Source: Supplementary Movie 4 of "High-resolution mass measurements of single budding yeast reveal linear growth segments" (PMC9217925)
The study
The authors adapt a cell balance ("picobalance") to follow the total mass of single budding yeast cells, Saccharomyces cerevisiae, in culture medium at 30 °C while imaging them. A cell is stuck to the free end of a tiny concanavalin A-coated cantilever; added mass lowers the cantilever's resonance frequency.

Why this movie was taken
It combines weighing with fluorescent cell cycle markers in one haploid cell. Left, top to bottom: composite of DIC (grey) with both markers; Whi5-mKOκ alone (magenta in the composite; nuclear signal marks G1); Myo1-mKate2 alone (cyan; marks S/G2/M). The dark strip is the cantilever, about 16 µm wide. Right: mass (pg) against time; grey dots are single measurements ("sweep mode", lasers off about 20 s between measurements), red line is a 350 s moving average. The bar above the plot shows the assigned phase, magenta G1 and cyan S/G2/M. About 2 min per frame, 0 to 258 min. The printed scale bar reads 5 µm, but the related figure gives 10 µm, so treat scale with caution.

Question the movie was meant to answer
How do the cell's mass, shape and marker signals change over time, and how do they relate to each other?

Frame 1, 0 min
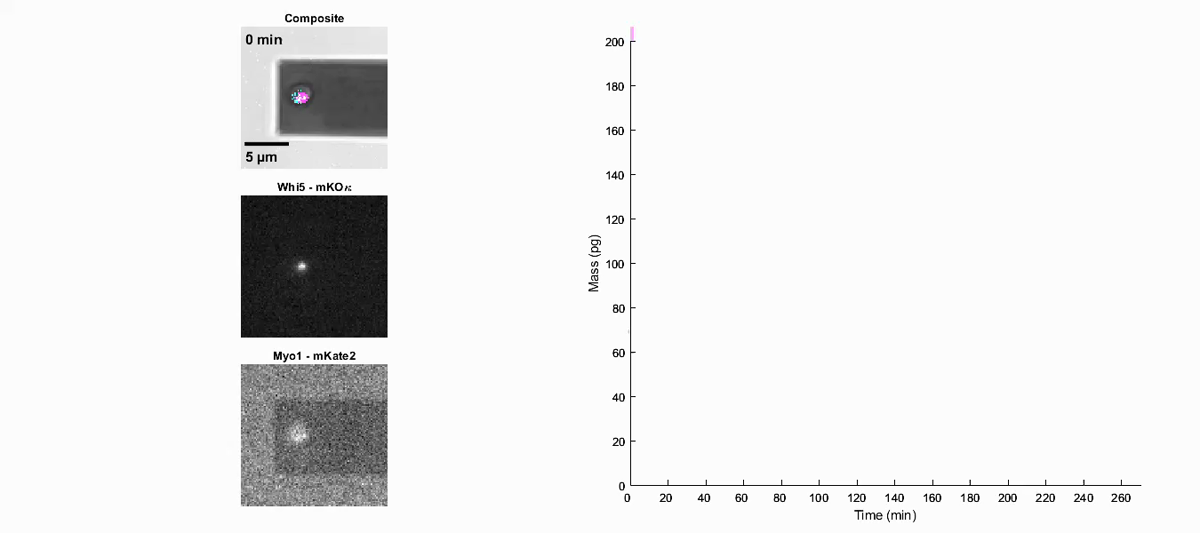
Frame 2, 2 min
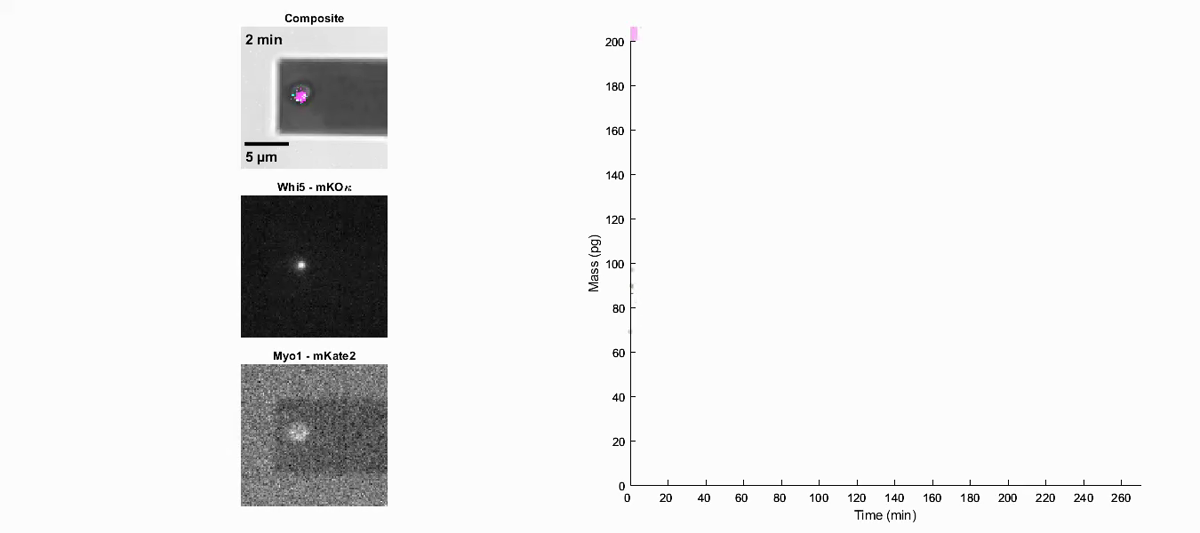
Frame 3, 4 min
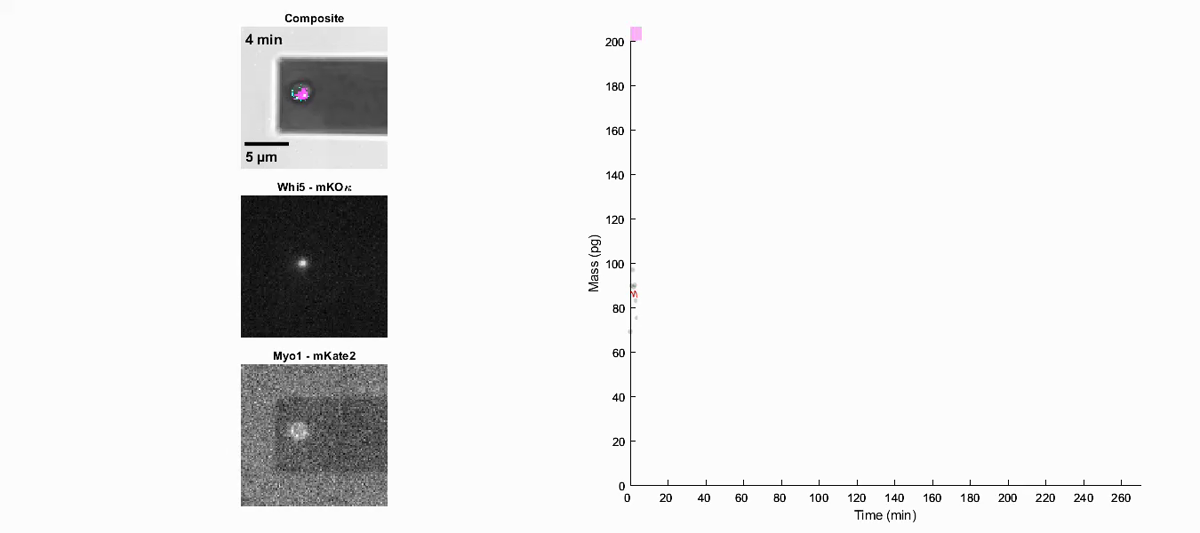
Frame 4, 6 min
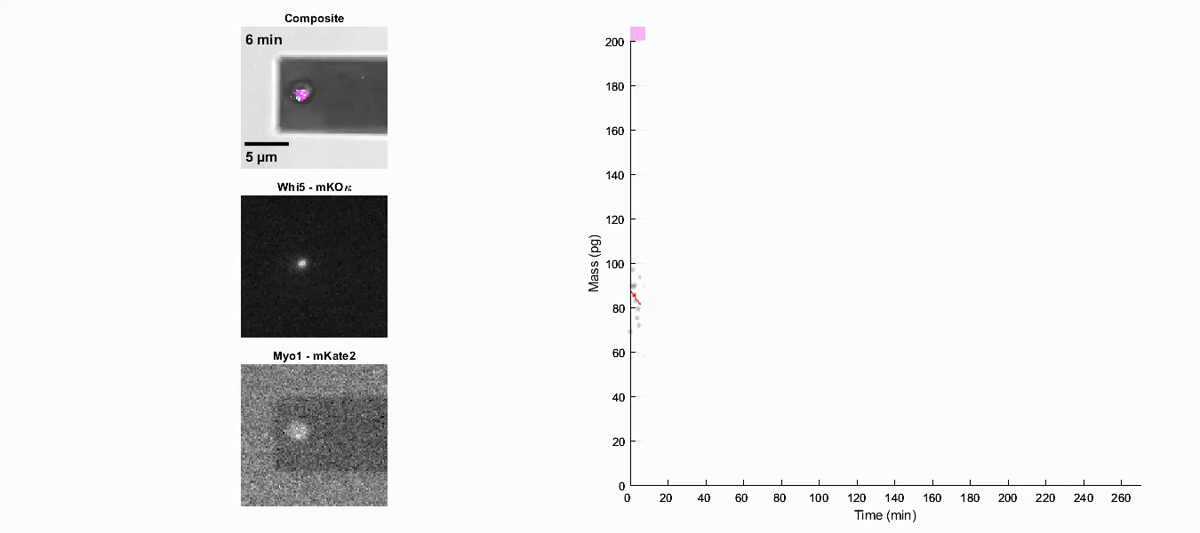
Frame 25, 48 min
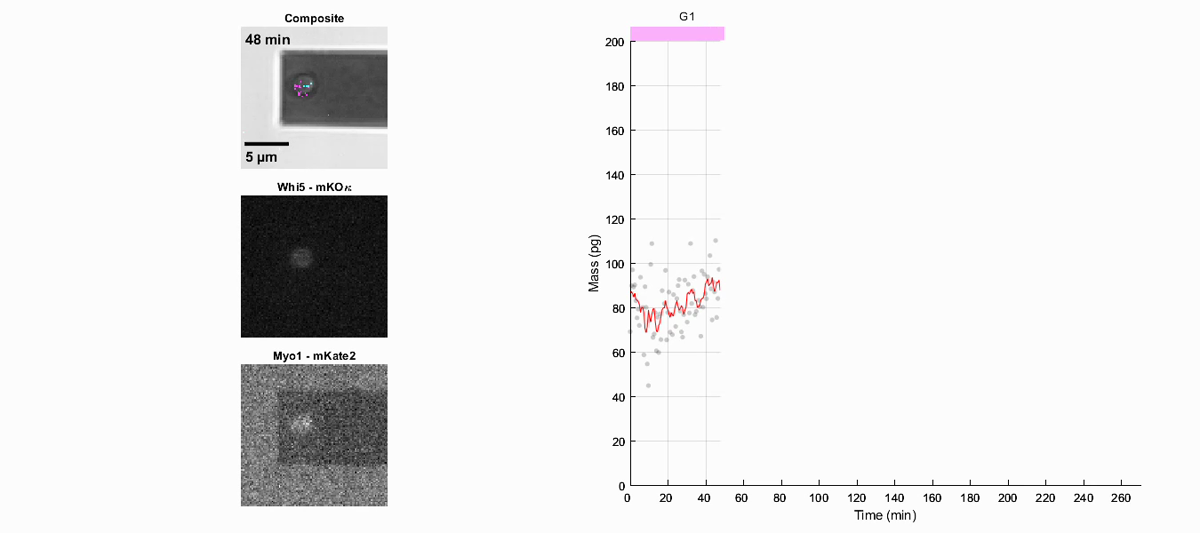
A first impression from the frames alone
Growth may proceed in roughly straight segments with abrupt rate changes, several of them inside a phase. Seen: the trace looks like segments of different slope: a rise from about 15 to 45 min, little net gain to about 66 min, a rise to about 135 min, a flat stretch to about 182 min, then a noisy higher level. Only some breaks lie near a Whi5 or Myo1 event. The break near 140 min falls within S/G2/M. Inference: growth could switch between approximately constant rates, for instance as secretory, ribosomal or metabolic capacity changes stepwise, rather than follow one smooth law. The notes compared only a line and one exponential over the whole record, which cannot test this. A moving average of noisy data also creates apparent segments.

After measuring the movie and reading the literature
Does this yeast cell gain mass in bursts?
The weighed yeast cell's mass trace looks like straight stretches of different steepness, but this one noisy recording does not show that they are more than noise, and growth in straight segments is already the headline claim of the paper the movie comes from.

A yeast cell might add mass steadily, in proportion to its size, or in straight stretches that switch rate. The first reader saw switching in this one cell, including a break near 140 min inside the budding phase, and warned that smoothing could create it.

I recovered 351 single readings. The uneven shape is there: 0.52±0.06 pg/min from 66 to 135 min, then 0.12±0.13 to 182. But readings scatter by 11.1 pg, the noise the paper reports without a cell. When each extra segment must pay for its parameters, one line is preferred for the whole record and for S/G2/M alone. Segments as large as the reader's would have been noticed in 300 of 300 simulations.

Some results go the other way. The record is not a line plus independent noise: residuals are weakly correlated, several breaks together improve the fit more than in 400 of 400 linear simulations, and a rebuilt version of the authors' rule finds four change points over the whole record. Slow noise sized from this same record gives that many in 12% of runs, and in 1% if somewhat smaller. A slowing at 135 min is nominally significant in a window picked after looking, and the S/G2/M test would catch it only 36% of the time. Without a long cell-free recording I cannot tell instrument wander from growth; I lean towards mostly smoothed noise on near-steady growth, at about 65%.

The other movies show that growth rate does vary: all five depart from one line, Movies 1-3 by 2.3-5.3 pg rms against a stated smoothed noise of 0.45 pg. Whether the pieces are straight is unsettled. With both models free to place their knots, a smooth curve has the lower BIC in 4 of 6 stretches, one is a tie, and whole Movie 2, with its abrupt jump, favours segments. An earlier comparison with fixed spline knots favoured segments in all six at the selected break number. Averaging in the plotted lines favours smoothness.

The idea is not new. Switching linear segments are the paper's title result, and this cell is its Fig. 3a. In 5 of the paper's 19 sweep-mode cells the segmented fit equals a single line in R2. Ranking by R2 rewards extra segments; a penalised comparison was made for fission yeast in 2006, without settling the matter. The proposed secretory, ribosomal or metabolic switching is untested here. What remains is a caution: this movie alone does not demonstrate segmented growth.

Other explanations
1) Real switching between constant rates in this cell, about 15%. For: the departures above. Against: no break pays for itself in BIC; later fitted slopes alternate about -0.9, 2.1, -1.8, 2.0 pg/min, hard to read as growth.

2) Smoothly varying growth, including slowing near 135 min, about 20%. For: cubic trend plus white noise gives the 4-break gain (p=0.21) though not the 8-break gain (p=0.005), and never 4 change points (0 of 100). In other movies free-knot smooth curves have the lower BIC in 4 of 6 stretches (Movie 1, both halves of Movie 5, Movie 6), Movie 3 is a tie (10.7 vs 11.4), whole Movie 2 favours segments (188.9 vs 195.4). Controls: true segments recognised 12 of 12, true smooth curve 11 of 12. Against: in an earlier comparison with evenly spaced spline knots, segments fitted better in 30 of 43 pairings and at the selected break number in all 6 stretches; that comparison let only the segments choose their knots. The fits use red lines already averaged, which rounds corners and favours smooth curves.

3) Cell or bud shifting on the cantilever: not tested here. A jump near 70 min in Movie 2 and the bud detachment in Movie 5 show that mass steps can be abrupt; only the second has a stated non-growth cause.

4) Single exponential over the whole record: worse than a line by 36 BIC units.

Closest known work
Nearest: PMC9217925 (source, opened): same claim, same cell; it does not penalise extra segments. PMC1444923 (opened): single fission yeast, bilinear versus exponential length growth by F-test, AIC and BIC; slightly favours bilinear, says the evidence cannot settle it. PMC9658999 (opened): cites growth-rate maxima in G1 and G2 and minima at budding and mitosis; rate changes, not straight segments. PMC10697733 (abstract only): Bayesian partition into linear segments. PMC8797179 (abstract only): three growth phases in fission yeast. Left as new: nothing biological; only a penalised re-check of one published trace.

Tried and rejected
AIC chose 8 breaks, but also a median of 8 for a line plus slow noise. Matching this cell to a Supplementary Fig. 9 panel failed: the last panel has a similar range, but lacks the 146 pg reading and prints R2 76.7 against 69-70 here.

Corrections to my first version: it mislabelled some movies (the jump near 70 min is in Movie 2, not 6); it said splines fit as well in most records, which a check did not show, so I ran the fairer free-knot test; and it overstated the power for the 135 min break.

Break counts in other movies come from smoothed red lines, serially correlated, with knots capped at 7; they are descriptive.

